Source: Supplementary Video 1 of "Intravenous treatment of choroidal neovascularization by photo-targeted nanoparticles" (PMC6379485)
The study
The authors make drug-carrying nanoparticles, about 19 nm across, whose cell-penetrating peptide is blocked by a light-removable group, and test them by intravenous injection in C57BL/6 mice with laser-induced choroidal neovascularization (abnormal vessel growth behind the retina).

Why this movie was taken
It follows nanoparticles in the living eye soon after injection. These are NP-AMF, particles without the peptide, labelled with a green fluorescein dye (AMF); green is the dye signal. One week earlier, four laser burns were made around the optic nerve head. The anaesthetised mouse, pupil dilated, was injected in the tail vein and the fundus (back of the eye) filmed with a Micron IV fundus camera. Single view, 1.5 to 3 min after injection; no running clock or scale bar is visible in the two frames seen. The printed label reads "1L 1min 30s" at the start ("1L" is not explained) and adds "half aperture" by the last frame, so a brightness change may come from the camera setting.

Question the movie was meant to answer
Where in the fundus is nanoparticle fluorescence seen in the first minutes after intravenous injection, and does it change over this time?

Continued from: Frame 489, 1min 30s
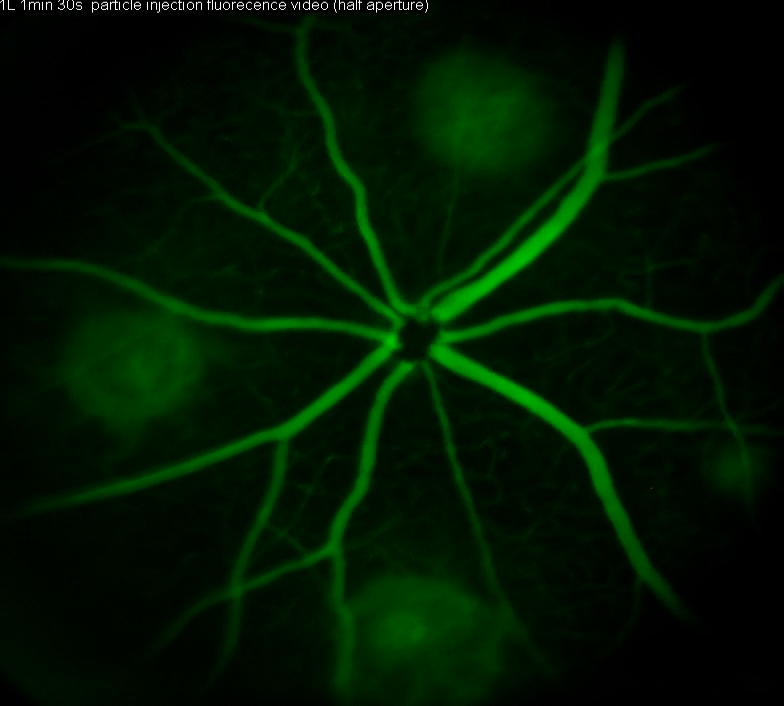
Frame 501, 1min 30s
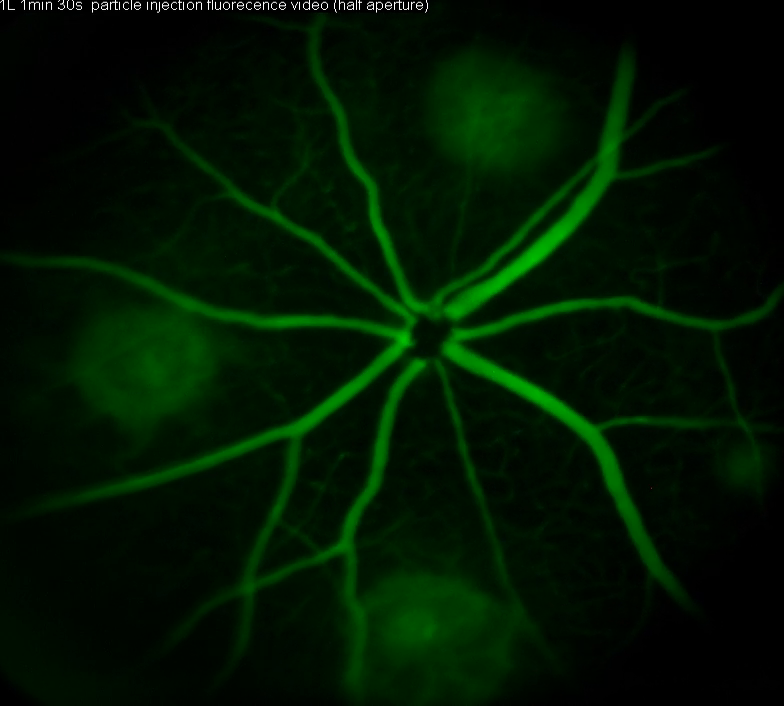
NP-AMF stays in the retinal vessels and presumed burn lesions, with no lasting redistribution. The vessels running up from the disc and the thin one below it broaden and fade twice as the eye moves, then regain narrow edges beside dark retina, so there is still no visible escape of particles across the inner barrier.

The lesions keep their borders. The left one's ring and core and the lower one's core end slightly clearer as the retinal branches sharpen too, which fits steadier imaging rather than particle entry.

The lesion signal could also come from retinal vessels injured by the laser heat. However, the trunk skirting the left lesion and the vessel beside the lower one stay continuous, without an obvious focal bulge or a plume of dye from their walls. Major retinal vessels are therefore unlikely sources. That leaves choroidal vessels, dye that leaked earlier and autofluorescence all possible, and damaged retinal capillaries over the burns would be hidden in the haze.

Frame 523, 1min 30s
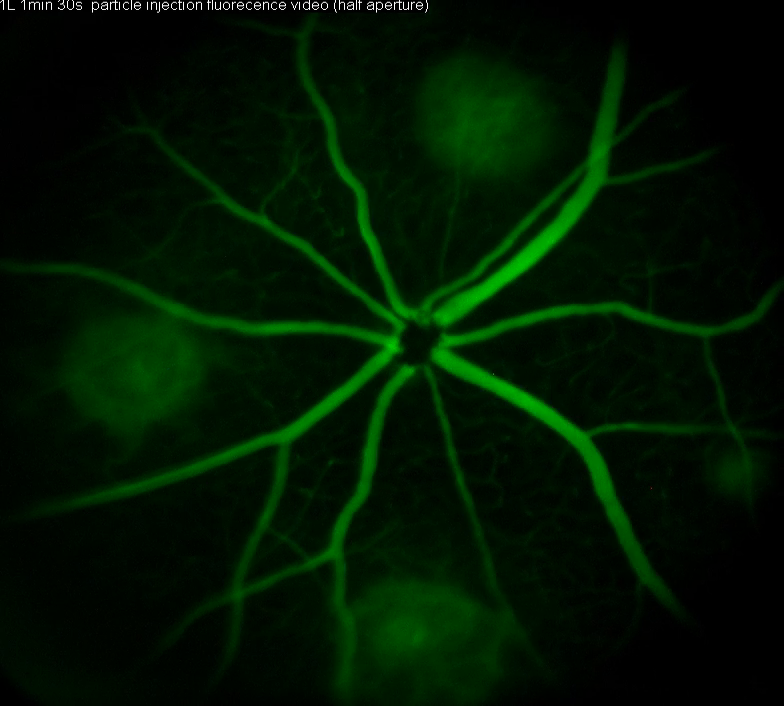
NP-AMF stays in the retinal vessels and presumed burn lesions, with no lasting redistribution. The fundus shifts, and the vessels running up from the disc and the thin one below it broaden and fade twice. Each time they regain narrow edges beside dark retina, so the inner barrier still shows no visible escape of particles.

Between these movements the trunks return to about the same width, so the broadening is not dilation, and neither the injection nor the light visibly changes vessel calibre here. The repeated rhythm fits breathing, although the frame rate is not given.

The lesions keep their borders. The left and lower cores end slightly softer even though the fine branches near the disc are crisp, which fits a focal plane nearer the inner retina rather than clearance.

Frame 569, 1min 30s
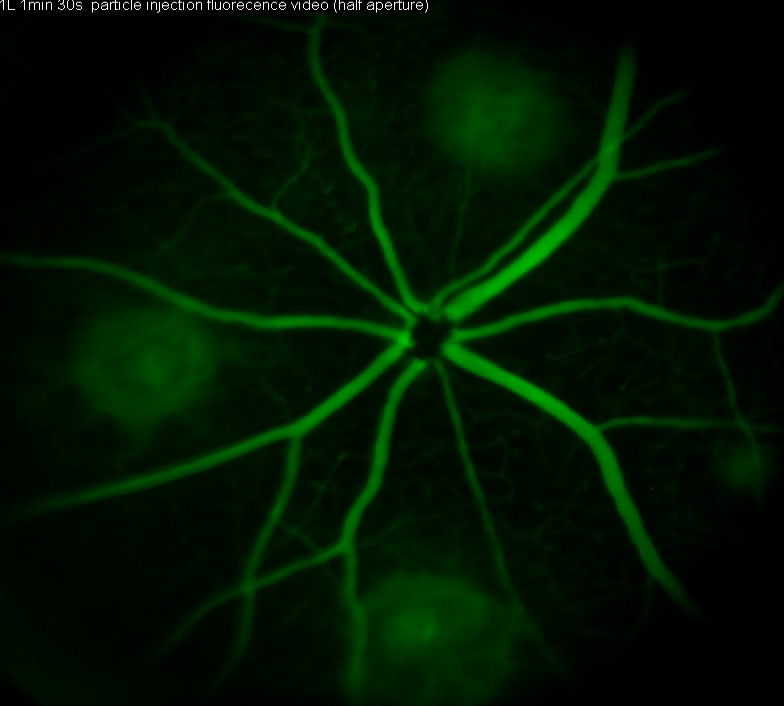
NP-AMF stays in the retinal vessels and presumed burn lesions, with no lasting redistribution. The vessels running up from the disc and the thin one below it broaden and fade at least four times with eye movement, each time regaining narrow edges beside dark retina. The inner barrier still shows no visible escape of particles, though leakage too faint to detect here cannot be excluded.

The lesions keep their borders, and the left and lower ones keep their cores.

A fine retinal branch runs from the disc to the edge of the upper lesion and stays filled but thin. Retinal and choroidal vessels could join at a laser lesion, which would let retinal blood feed the new vessels, although I have no direct evidence of that here. A large shunt would probably widen its feeding branch, and this one shows no widening, so a major retinal supply is unlikely there. The haze hides where the branch ends, so a small connection remains possible.

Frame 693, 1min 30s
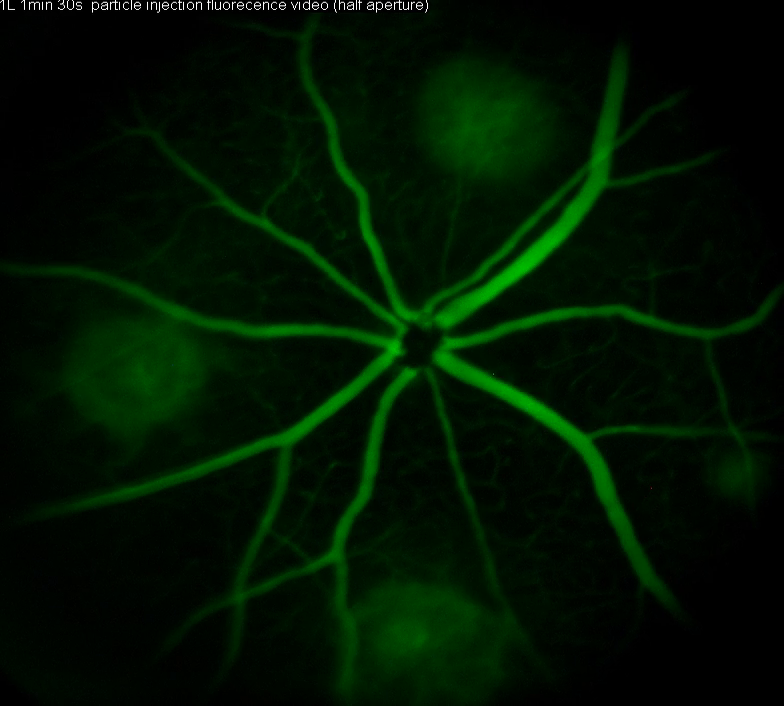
NP-AMF stays in the retinal vessels and presumed burn lesions, with no lasting redistribution. The vessels running up from the disc and the thin one below it broaden and sharpen at least nine times as the eye moves rhythmically. They always return to narrow edges beside retina that is growing darker, as the diffuse glow loses another tenth or so, so the inner barrier still shows no visible escape of particles. The lesions keep their borders and their left and lower cores. Lesions and trunks both dim by a few percent, and no lesion gains on the trunks.

The dark fundus between the lesions does not show that the choroid retains its particles. Fenestrated choroidal capillaries may let some out into the surrounding tissue, but pigment epithelium and melanin would hide them here. Where a burn has removed that pigment, such particles could show through without any new vessel leaking. The lesion signal therefore locates visible dye, but does not measure leakage from new vessels.

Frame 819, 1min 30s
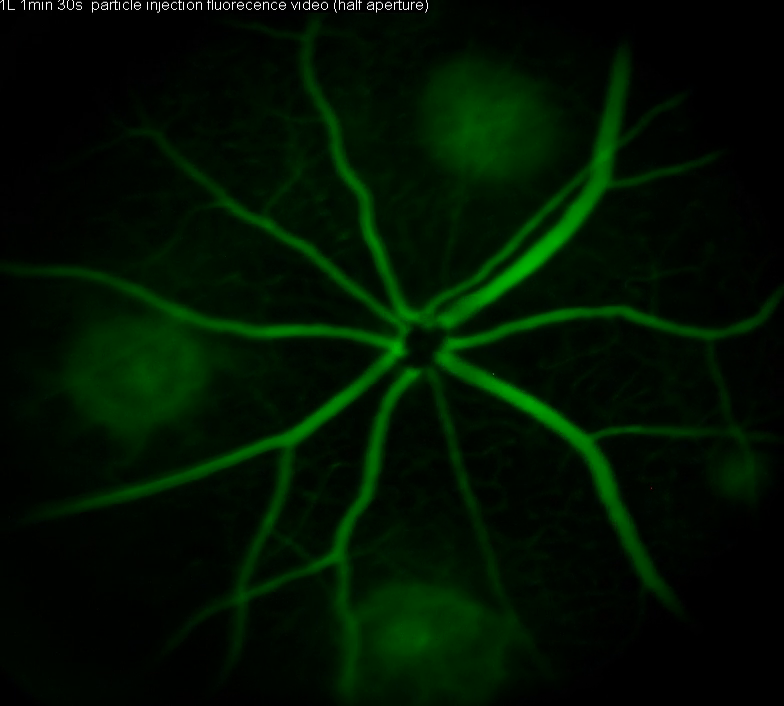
NP-AMF stays in the retinal vessels and presumed burn lesions, with no redistribution. The vessels running up from the disc and the thin one below it broaden and sharpen repeatedly with eye movement and end slightly soft. The retina beside them keeps darkening, so no particles are visibly escaping across the inner barrier.

The fundus dims gradually through this interval, with no sudden drop: the diffuse glow falls by about 11%, the lesions by 2 to 5% and the trunks by 1 to 2%. The left core keeps its contrast against its ring. So slow a fade could include particles leaving the blood, but bleaching, drifting illumination or focus could also produce it.

The filming light offers another test. Fluorescein bleaches under strong excitation: flowing blood would replace bleached particles, whereas trapped ones would fade progressively. Since the start, the lesions have lost roughly 10 to 17% of their brightness above their surroundings, and the trunks roughly 4 to 9%. The small excess is in the direction that bleaching of stationary dye or autofluorescence would give, but washout, or error in allowing for the fading glow, could give it too, so it does not settle which the lesions contain.

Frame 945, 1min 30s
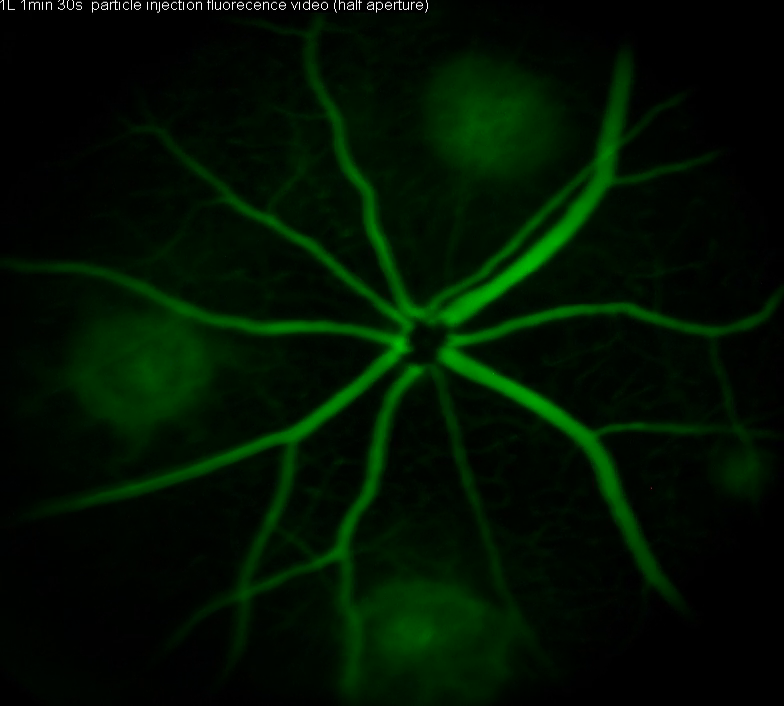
NP-AMF stays in the retinal vessels and presumed burn lesions, with no lasting redistribution. The slow fade continues without recovery: the diffuse glow loses another tenth or so, the lesions about 3 to 5% and the trunks about 1 to 2%. Each trunk flickers by more than that as the eye moves, so a single frame can look brighter or sharper without any particles returning to the blood. The left lesion's faint core keeps its contrast throughout.

The vessels running up from the disc and the thin one below it still soften and sharpen with the movement, while the retina beside them and the disc centre stay dark. The inner barrier therefore shows no visible escape of particles. The lesions keep their borders and gain no brightness relative to the trunks; if anything they fade slightly faster, the opposite of net accumulation. A balance of slow leakage and washout remains possible, as does signal already present before this movie began.

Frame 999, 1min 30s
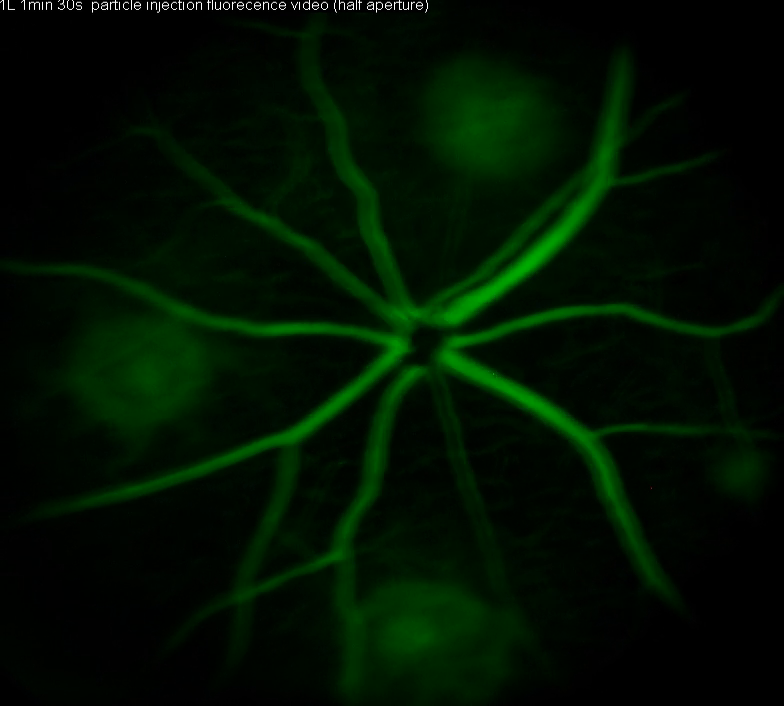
NP-AMF stays in the retinal vessels and presumed burn lesions, with no lasting redistribution. The vessels running up from the disc and the thin one below it soften and sharpen more than once and end with doubled edges, while vessels lying along the movement stay narrow. This is again eye motion, probably breathing, and the retina beside them stays dark, so no particles visibly escape across the inner barrier. The lesions keep their borders, and the left and lower ones keep their cores. The diffuse glow over the retina is now about a third of its first brightness, while trunks and lesions keep most of theirs.

When the eye is steady, the broad trunks look filled across their width, without bright rims. A heavy coat of particles on the endothelium would tend to brighten the vessel margins, so most of the visible dye is probably in the flowing blood. That fits particles lacking the peptide, although sparse binding to the wall would be hidden by the dye in the blood.

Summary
Retinal vessels have tight junctions that normally confine particles of about 19 nm, while the choroid's fenestrated capillaries are leakier, sealed off and masked by pigment epithelium. Laser burns breach that layer, and new choroidal vessels typically grow through. From the first frame, labelled 1 min 30 s, NP-AMF already fills the retinal trunks and fine branches, and three broad hazy patches and one small one mark the presumed burns. I did not see their arrival. Through the last frame, the particles stay in these places, and the lesions keep their borders without spreading or brightening relative to the trunks. What changes is brightness, smoothly and throughout. A diffuse glow over the retina and disc falls by about two thirds. Above that glow, the trunks lose only about 6 to 10% and the lesions about 11 to 20%. The retina beside the vessels therefore darkens, the opposite of leakage. Vessels lying across the eye's movement broaden and recover dozens of times, probably with breathing, not from leakage or dilation. The printed time never advances; the source gives 1.5 to 3 min, so single events can be timed only approximately.

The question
NP-AMF fluorescence lies in the retinal vessels and, apparently, at four presumed burn lesions, and this distribution does not change. The first frame shows the location clearly, and the final, motion-blurred frame still shows all four lesions within their earlier borders. Brightness does change: every compartment fades gradually, the diffuse glow most. The "half aperture" words are typed in early without any step in brightness, so they do not explain this. In the companion movie at 4 to 5 min, the same vessels and lesions are dimmer still, and the lesions again do not gain on the trunks. Why they fade is not answered: clearance from blood, bleaching and drifting light or focus all remain possible. Nor does the movie show whether lesion signal is particles inside new vessels, leaked particles, choroidal dye seen through lost pigment, or autofluorescence. Slow leakage balanced by washout could go unnoticed.

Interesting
1. The diffuse glow fades far faster than the vessels. It covers the disc as well as the retina, so it is probably out-of-focus light from the lens or cornea, or from dye in the choroid. Confidence is high for the fade, low for its source. Filming an uninjected eye, and an injected eye with the light shuttered between exposures, would separate bleaching from clearance.

2. The left and lower lesions have brighter cores and darker bands, and this contrast barely changes. Vascular tissue bordered by scar or surviving pigment could produce this. Confidence is high for the pattern, low for the cause. OCT angiography, then flat mounts stained for endothelium and pigment epithelium, would test it.

3. The lesion beside the peripheral branch stays about a third as wide as the upper and left ones and somewhat fainter. It may be a weaker burn with fewer new vessels, though position at the field edge could dim it. Confidence is high that it is smaller, low on why. Recentring the camera, with pre-injection images and OCT of lesion volume, would separate these.

4. A fine retinal branch reaches the upper lesion's edge and disappears in the haze. It could pass over the lesion or join its vessels; its thinness argues against a large shunt. Confidence in a connection is low. High-speed angiography from injection would show which supply fills first, and confocal imaging of cleared eyes could trace the branch.

